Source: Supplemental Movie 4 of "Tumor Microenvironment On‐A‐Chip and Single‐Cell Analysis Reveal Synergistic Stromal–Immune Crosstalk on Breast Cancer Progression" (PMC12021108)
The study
The authors build a 3D microfluidic chip with a central tumor region (cancer cells in collagen I and Matrigel) surrounded by a stroma region (collagen I). They compare human triple-negative breast cancer cells cultured alone, with patient-derived fibroblasts, with macrophages, or with both.

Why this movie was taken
It is one of a set used to track single cells in each culture condition. Here SUM159 cancer cells, stably expressing mCherry (red), share the chip with macrophages derived from THP-1 monocytes in the stroma; no fibroblasts were added. No macrophage label is stated. Single panel: red fluorescence over a transmitted-light view, 10x objective. Numbered coloured dots and lines are manual tracks of individual cells, added afterwards; their colours are not fluorescence. Recording began after about 48 h of culture; one frame every 45 min, printed clock (h:min) 00:00 to 16:30. Scale bar 50 µm. The identification follows the file's caption; the frames carry no condition label.

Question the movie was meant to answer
How do individual cancer cells move through the 3D stroma when macrophages are present, in speed, distance and direction?

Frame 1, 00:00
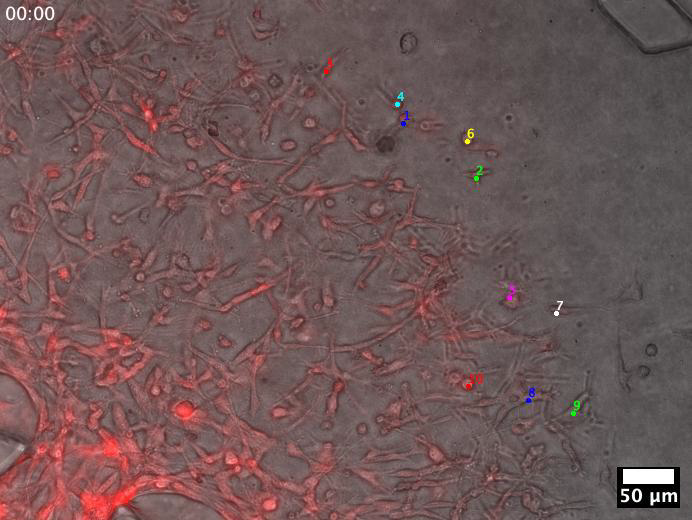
SUM159 cancer cells have already left the tumor region and are invading the collagen I stroma, where unlabelled THP-1-derived macrophages share the gel. The mCherry-positive cells are packed into thick, overlapping strands around the chip's posts near the tumor region, then thin out into single cells toward an almost empty matrix, so about 48 h of culture has produced a density gradient with an advancing front.

Most cells are spindle-shaped with long, thin processes, as expected of this mesenchymal-like line. In other 3D collagen work, such cells extend actin-rich protrusions, grip fibres through integrins, pull the rear forward by actomyosin contraction, and use proteases such as MT1-MMP to widen tight pores. A minority are rounded; they could be dividing, dying or moving in a more amoeboid way, and one frame cannot separate these. The paper's macrophage movie shows this same field and tracks three rounded, mCherry-poor cells beyond the front as macrophages, plus dark granular cells within the crowd. Other dim cells at the far edge stay unassigned, because mCherry is very weak there even in tracked cancer cell 9.

In other breast cancer models, macrophages supply EGF while tumor cells supply CSF-1, promoting tumor cell motility and invasion [PMC5894135]. Here the tracks will test how fast, far and straight cancer cells move with macrophages present. All ten marked cells lie at or near the front, so they sample the leading invaders, with room ahead, rather than the crowded interior.

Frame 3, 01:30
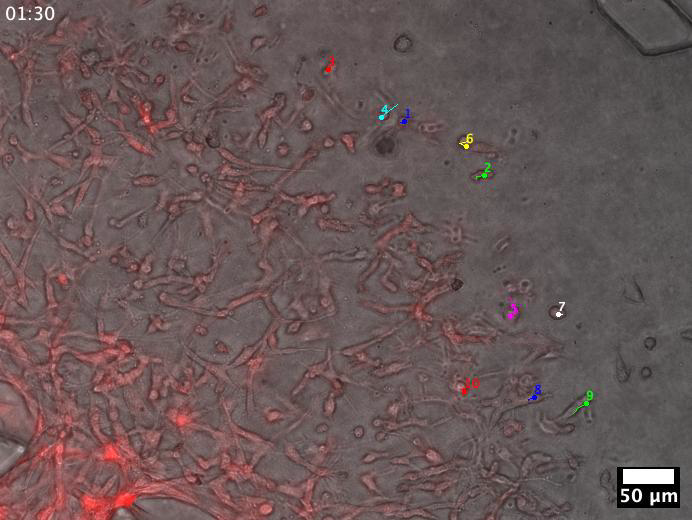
The leading SUM159 cells change shape more than they travel. Cells 6 and 7 draw in their processes and become smooth spheres by 01:30, almost in place. Releasing most adhesions to enter mitosis would produce this; a loss of grip before repolarizing is the alternative. Cell 9 withdraws a long, thin process and settles into a compact spindle: its marker shifts about 15 µm toward the outward end, but the body itself gains little. Cell 3 also shortens from a thin spindle to a compact body.

Cell 5, already rounded, shifts about 13 µm along the front, while cell 4, the fastest at roughly 14 µm/h, heads back toward the crowd. Cell 1 stays in place. Neighbours thus share no heading, so each cell is probably following its own adhesions and local fibres; any macrophage cue is not visibly aligning them. Several cells behind the front also become shorter, although a focus shift may exaggerate this.

Near the tumor region, a bright round cell becomes two-lobed by 00:45, then a spread, star-like patch by 01:30. It has probably divided and its daughters are re-attaching, so proliferation may add cells behind the invasion front.

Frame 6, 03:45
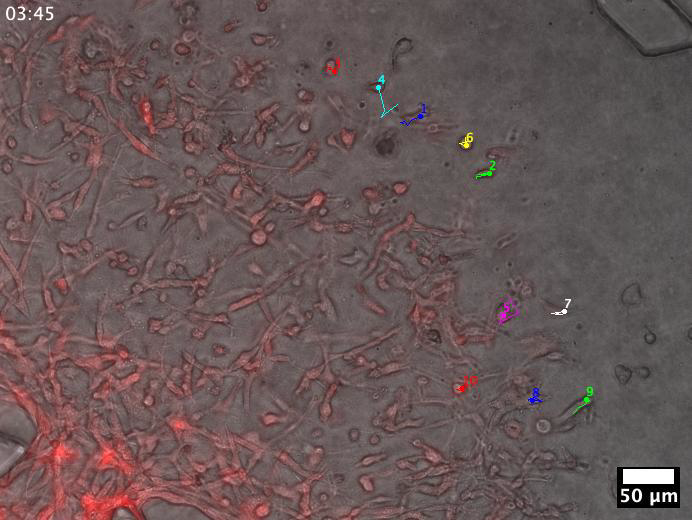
Two tracked leading SUM159 cells are in or near division, so rounding rather than probing explains their lack of progress. Cell 7 consists of two touching rounded lobes at 02:15, one smaller, which favours division over simple repolarization; by 03:00 it is one elongated outline, so separate daughters are not resolved. Cell 6 stays a smooth sphere throughout, as expected of a cell held in mitosis, and its marker only moves across that body. Near cell 9's rear another cell becomes a sphere by 03:45, and so does an mCherry-positive cell behind the front.

The other cells divide into movers and stayers. Cell 1 stretches after 02:15 and its body moves roughly 12 µm outward, while cell 4 turns sharply and covers roughly 30 µm along the front, so its earlier inward run was not a lasting direction. Cells 2 and 9 hold position; the back-and-forth of cell 2's marker is mostly along its own elongated body, not travel.

A dark, granular cell with little mCherry travels over 50 µm among the cancer cells, and a round cell beyond the front grows a tail. The companion movie tracks both as macrophages, so one macrophage is roaming within the crowd while the other reshapes almost in place.

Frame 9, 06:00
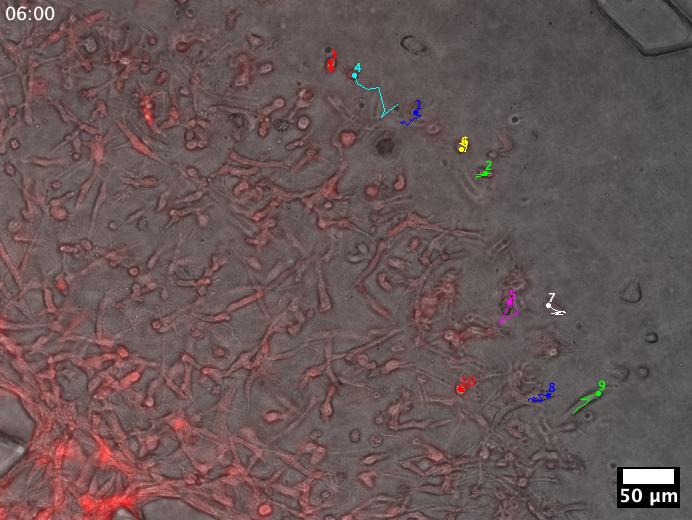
SUM159 cells are dividing at the invasion front itself. Cell 6, a sphere until 03:45, is two equal touching round cells at 04:30 and still a joined pair at 05:15. Beside cell 9's rear, another sphere also becomes two round cells at 04:30, and these separate and lengthen by 05:15. Proliferation therefore adds cells at the leading edge, and for dividing cells a stalled track does not mean failed migration.

Among the migrating cells, cell 9 ends its stall: its body advances about 8 µm along its long axis, and a thin leading process reaches a neighbouring mCherry-poor cell by 06:00. Cell 8 extends outward by a similar amount. Cell 5 leaves its rounded state and elongates along the front, retracing its route. Cell 4 remains fastest, about 12 µm/h net, mostly along the front and slightly inward. Speed and invasion are therefore uncoupled. Cell 7's marker shifts by about 17 µm, but its body stays in place, and cell 1's advance has stopped.

Behind the front, the large sphere is gone by 04:30, while another cell is round then and irregular and spread by 05:15, which also suits mitosis although daughters are not clear.

The tailed macrophage draws itself into an oval, and no tracked cell visibly steers toward it.

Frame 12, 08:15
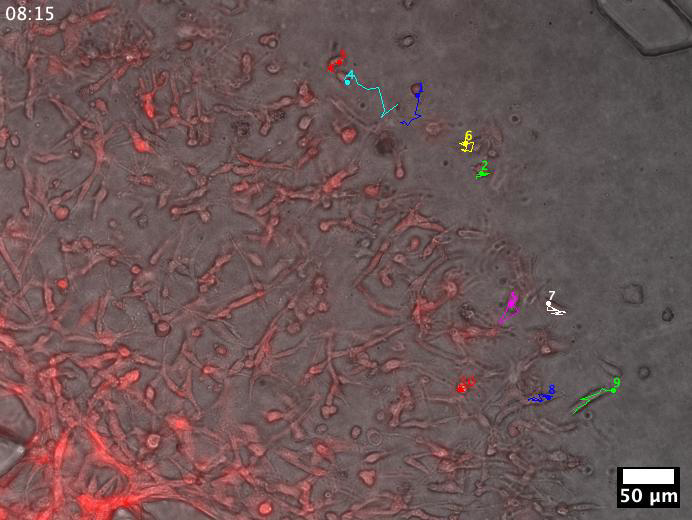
The leading SUM159 cells now combine persistent migration with recovery from division. Cell 9 keeps advancing along its established axis, front and rear together, consistent with one dominant protrusion and steady rear release. Its marker gains about 17 µm but its body somewhat less, because the marker moves toward the tip. The mCherry-poor cell that its process had reached becomes elongated and bends away. Cell 6's daughters lie side by side at 06:45 and put out thin processes by 07:30, so they are probably regaining adhesions.

Cell 1 resumes movement, its body gaining nearly 20 µm, mostly before 07:30, then becomes a smooth sphere by 08:15. Cell 4 slows to about 4 µm/h net, so its speed was a temporary state. Cell 2 shortens in place and sends a process toward cell 6's daughters. Cell 7's body does not travel, and cell 8's outward end extends and then withdraws, probably because its new adhesions fail.

Behind the front, two spread mCherry-positive cells become round between 07:30 and 08:15, one keeping a thin process. They are probably entering mitosis, but division is not yet visible.

Beyond the front, one tracked macrophage travels about 27 µm while another stays put, arguing against gel drift and showing that macrophages here differ in motility. The tracked cancer cells show no shared turn toward them.

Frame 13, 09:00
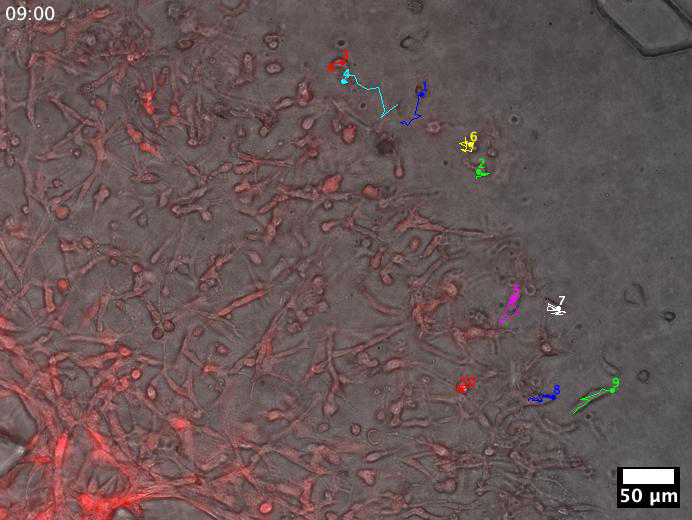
Behind the front, an SUM159 cell completes a division. The large sphere seen at 08:15, about 16 µm across, is replaced at 09:00 by two touching round cells of roughly 11 µm, both with weak mCherry. This supports the earlier reading of that rounding as mitosis. The daughters have not yet spread, so they probably have still to rebuild adhesions before they can migrate. Nearer the tumor region, a lobed, bright cell becomes a compact sphere beside an irregular body; this could be rounding or separation of overlapping cells, so division is unproven there.

At the front, cell 9 pauses after its persistent run, so its leading protrusion holds position without further advance. Cell 8 extends its outward end by about 5 µm. Cell 1 loses its smooth round outline without splitting, so its rounding at 08:15 did not lead to a visible division. Cell 7's marker moves about 11 µm, but along a body that has not changed place, and the others shift little.

Beyond the front, two mCherry-poor cells change from round to more irregular. One is a tracked macrophage; the larger one has no assigned identity. Neither change visibly redirects tracked cancer cells.

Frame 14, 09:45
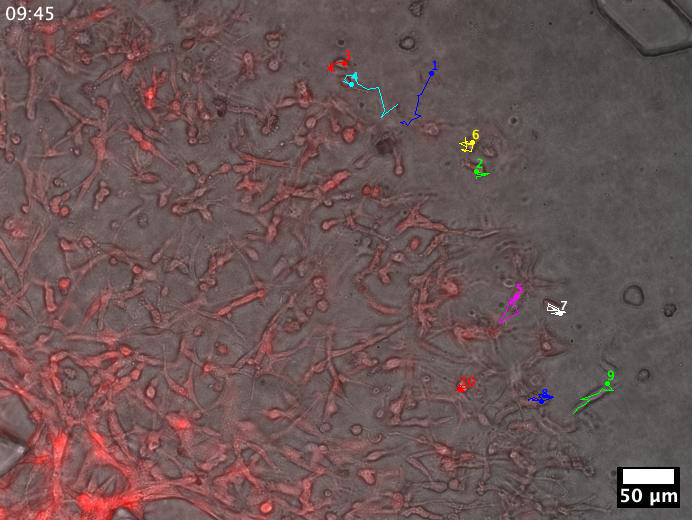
Behind the front, the SUM159 daughters of the division seen at 09:00 have probably already re-spread. The two touching spheres are gone by 09:45, and thin, pale processes occupy their place, so adhesion appears to return within about 45 min, although a daughter could also have left focus. Nearer the tumor region, the compact sphere has also lengthened into an oval beside an elongated neighbour. This makes a post-mitotic pair more likely there, without proving it.

At the front, cell 1 resumes migration: its body spreads and moves about 17 µm outward along its earlier heading, roughly 23 µm/h and well above the tracked cells' usual pace. A sudden rear release or an easy path through the collagen could explain it. Cell 8 withdraws its outward end by about 12 µm, more than its last gain. Cell 9 keeps its axis and holds its ground; only its marker moves sideways near the tip.

Beyond the front, a tracked macrophage rounds up again, so its irregular shape was transient. A larger mCherry-poor cell becomes a smooth sphere of about 19 µm, which may be mitotic rounding instead; it is not among the tracked macrophages.

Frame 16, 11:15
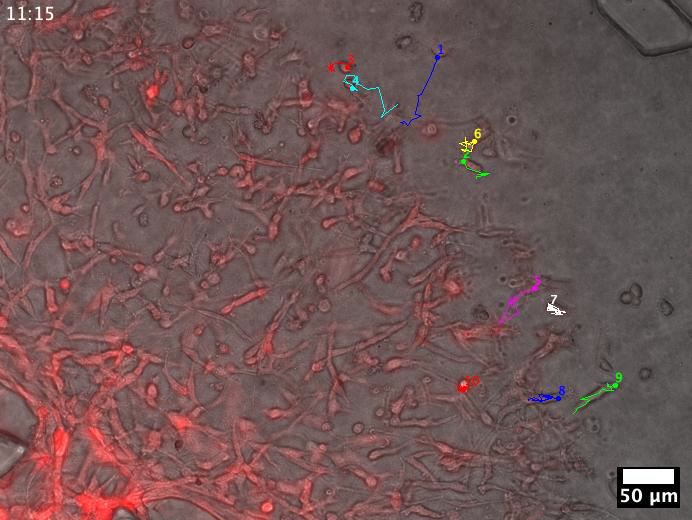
The leading SUM159 cells are moving in bursts again. Cell 1 keeps its heading, its body advancing about 7 µm by 10:30 and then about 20 µm, so it retains its polarity through a slower phase. It passes a tracked macrophage at a distance of roughly 30-35 µm without turning to it or stopping. Cell 8 re-extends beyond its previous limit, probably because a protrusion finally held, and cell 9's rear follows its front, so the whole spindle creeps farther out. Cell 5 becomes long and spread, its marker moving roughly 15 µm or more with the outward end after 10:30. Cell 2 shifts slightly along the front behind a process pointing toward the crowd, and cell 7 stays in place. Direction still differs between neighbours, without a shared macrophage cue.

Beyond the front, the large mCherry-poor sphere is replaced at 11:15 by three touching rounded lobes. This looks like a division, perhaps an abnormal one, although blebbing is possible. THP-1 cells differentiated with PMA largely stop cycling [PMC7347797], and this cell is not among the tracked macrophages, so a dim SUM159 cell is at least as likely. Its rounding at 09:45 may therefore have been mitotic.

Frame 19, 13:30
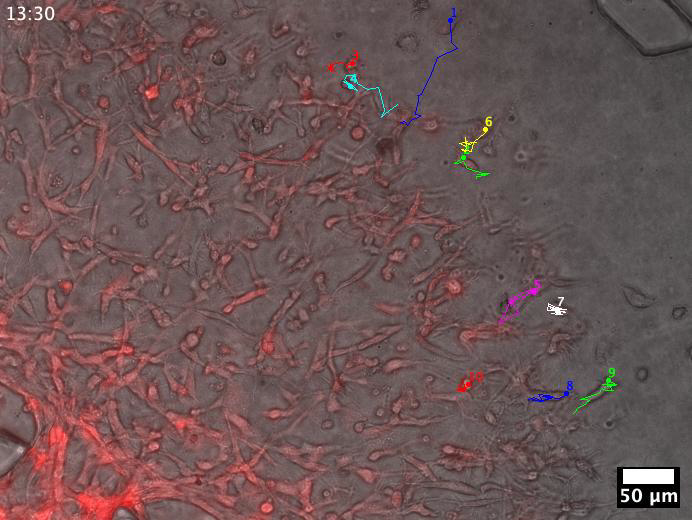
SUM159 cell 1 keeps leading the invasion, its body ending about 25 µm from its 11:15 position, roughly 11 µm/h net. It moves at a new angle until 12:00, then turns back to a straighter outward course. It therefore steers without losing its outward bias, probably by choosing between competing protrusions or fibres.

Cell 9 continues to creep forward while its front splits into two short protrusions; its marker alternates between them, but the body does not oscillate. Cell 8 holds its recent gains and adds about 9 µm at its outward end. Cell 6's marker moves about 12 µm onto a larger spread mCherry-positive cell touching the small round one beside it, so this gain may reflect a change of cell rather than escape from local probing. Cell 5's 18 µm setback and return lie along its own elongated body.

A granular tracked macrophage jumps about 37 µm in one interval near cell 5, far faster than the cancer cells.

Near the chip post, a sphere about 17 µm across appears at 12:00 and gives way to a ragged, spread patch by 12:45, suggesting mitosis, although blebbing or death remains possible. Another mCherry-positive cell nearby has rounded by 13:30.

Beyond the front, the three-lobed mCherry-poor cell puts out processes while still joined, then becomes one elongated shape by 12:45. Without separate daughters, failed division, blebbing or overlapping cells all fit.

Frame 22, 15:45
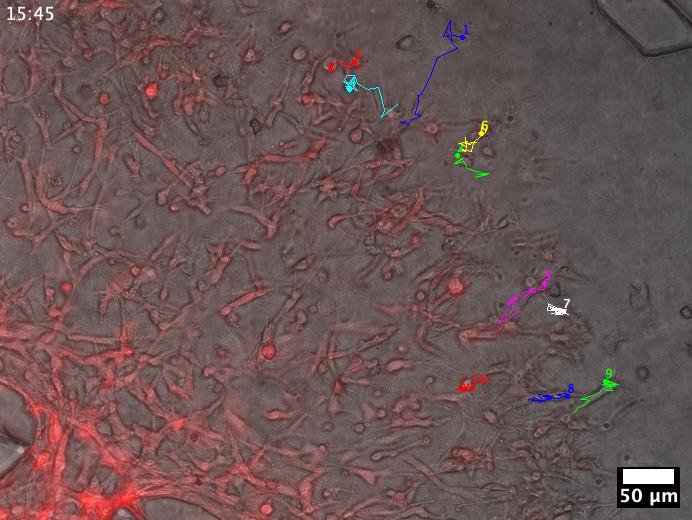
SUM159 cell 1's long outward run ends. Its body slips back only slightly by 14:15, then shifts sideways by a few µm per interval, so the best invader now reshapes and probes rather than advances. Its leading adhesion probably no longer gives net traction, letting a protrusion in another direction take over. Cell 5 instead extends its outward end, gaining roughly 10 µm by 15:00. Cell 9 still creeps forward, cell 8's tip withdraws and recovers, and cell 7 does not travel, so neighbours still show no shared heading.

The granular macrophage moves out through the front, passing close to cell 7 at 15:00 and reaching cell 5's outward end by 15:45. Cell 5's gain came before this contact, and cell 7 shows no clear response, so contact does not visibly trigger migration here.

Behind the front, the cell that rounded at 13:30 is still a slightly smaller sphere at 14:15, while its elongated neighbour has become two small round bodies. By 15:00 elongated shapes lie there again. Division of the neighbour is possible, since cells in 3D collagen can divide while elongated [PMC4872764], but overlap hides the lineage. Nearer the tumor region, a dark, compact round cell that stands out at 15:00 is one of the tracked macrophages.

Beyond the front, an mCherry-poor cell reshapes almost in place.

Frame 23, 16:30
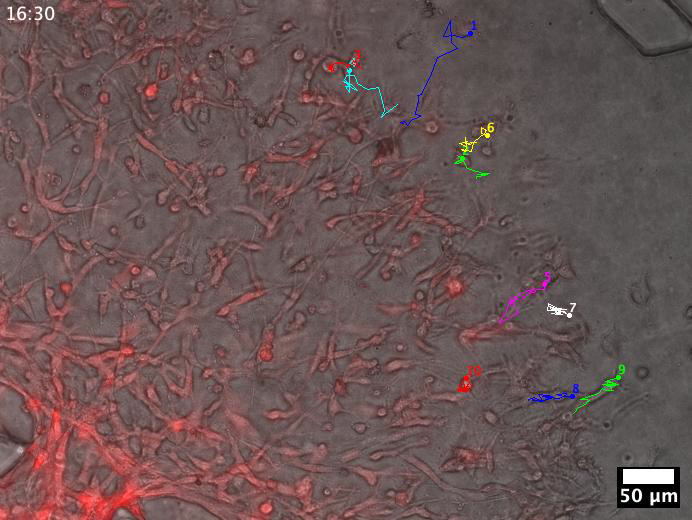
The leading SUM159 cells end the recording still moving on separate courses. Cell 1's body shifts about 12 µm, mostly sideways. Cell 9 extends a fresh protrusion, carrying its marker about 12 µm outward, while its rear also edges forward. Cell 8's long process gains a little and nearly reaches cell 9's rear. Cell 4 draws its body up along the crowd's edge by nearly 20 µm, cell 5 holds its position with a macrophage at its outward end, and cell 7 stays in place.

Over 16.5 h, cell 1 ends almost 110 µm from its start (about 7 µm/h net). Cell 9's marker gains about 55 µm outward, but its body only about 30 µm, and cell 4's 58 µm lies mainly along the front. Neighbours thus differ in persistence and heading, with no visible shared macrophage cue. The edge of the dense population has meanwhile advanced by roughly 40 µm, mostly after 06:00, helped by cells elongating and probably by the divisions seen at the front.

Behind the front, the compact dark cell present since 15:00 becomes irregular. It is a tracked macrophage, so this is a change of shape while it probes rather than an exit from mitosis.

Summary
SUM159 cells have invaded the collagen stroma before recording starts, leaving a dense population near the tumor region and a sparse front. In general, such cells migrate by extending protrusions, gripping matrix and retracting their rear. Here the leading cells do so in bursts, between pauses and divisions, and the edge of the dense population advances roughly 40 µm, mostly after 06:00.

Cell 4 makes most of its net movement, about 50 µm mainly along the front, by 06:00, then slows. Cell 9 creeps outward fairly steadily, its body gaining about 30 µm. Cell 1 moves modestly until 09:00, runs about 65 µm outward by 13:30, then shifts sideways. Cell 8 extends and withdraws a long process, while cells 7 and 10 stay nearly in place.

Cells also divide at the front: cell 6 and a cell beside cell 9 each become two round cells at 04:30, and cell 7 is two-lobed at 02:15. Behind the front, a large sphere at 08:15 gives way to two cells at 09:00. Proliferation therefore adds to the invading population.

The companion macrophage movie shows this same field. Among its tracked macrophages, some stay nearly in place, while one granular cell roams the crowd and leaves it, ending about 100 µm from its start.

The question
The movie answers this partly. With macrophages present, the ten tracks end roughly 10–110 µm from their starts, a net 0.5–7 µm/h; cell 1's fastest body step is about 27 µm/h. Persistence varies, and there is no tight common heading. Cell 1 passes a macrophage at about 30–35 µm without turning to it.

In the paper's cancer-only movie, ten tracked cells end about 10–90 µm from their starts, median about 20 µm against about 30 µm here, and also reverse often. With one field each, that overlap cannot show a macrophage effect, and bursts with reversals do not require macrophages.

The tracks are two-dimensional, sampled every 45 min and chosen near the front. Marks often move along a cell's own body, so path length and reversals are overstated for cells 2, 5, 7 and 9.

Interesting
First, cells divide at the invasion front and the stalled cell 6 was dividing. Tracking may therefore mistake mitosis for poor motility. I am confident for cell 6, less so for cell 7. A nuclear or cell-cycle reporter would separate the two and show how soon daughters migrate again.

Second, cell 1 switches from slow movement to a fast outward run between 09:00 and 13:30, then loses its heading. This could be a temporary polarity state, a softer path or a local signal. I am confident of the switch, not of its cause. Actin or Rac reporters, labelled macrophages and EGF-receptor or CSF-1-receptor inhibition would help.

Third, the roaming macrophage passes close to cell 7 at 15:00 and touches cell 5's outward end at 15:45, without a clear change in either. Cell 5's gain came first. One encounter proves little; many contacts at shorter intervals, with collagen imaging, would test whether macrophages open paths or signal on contact.

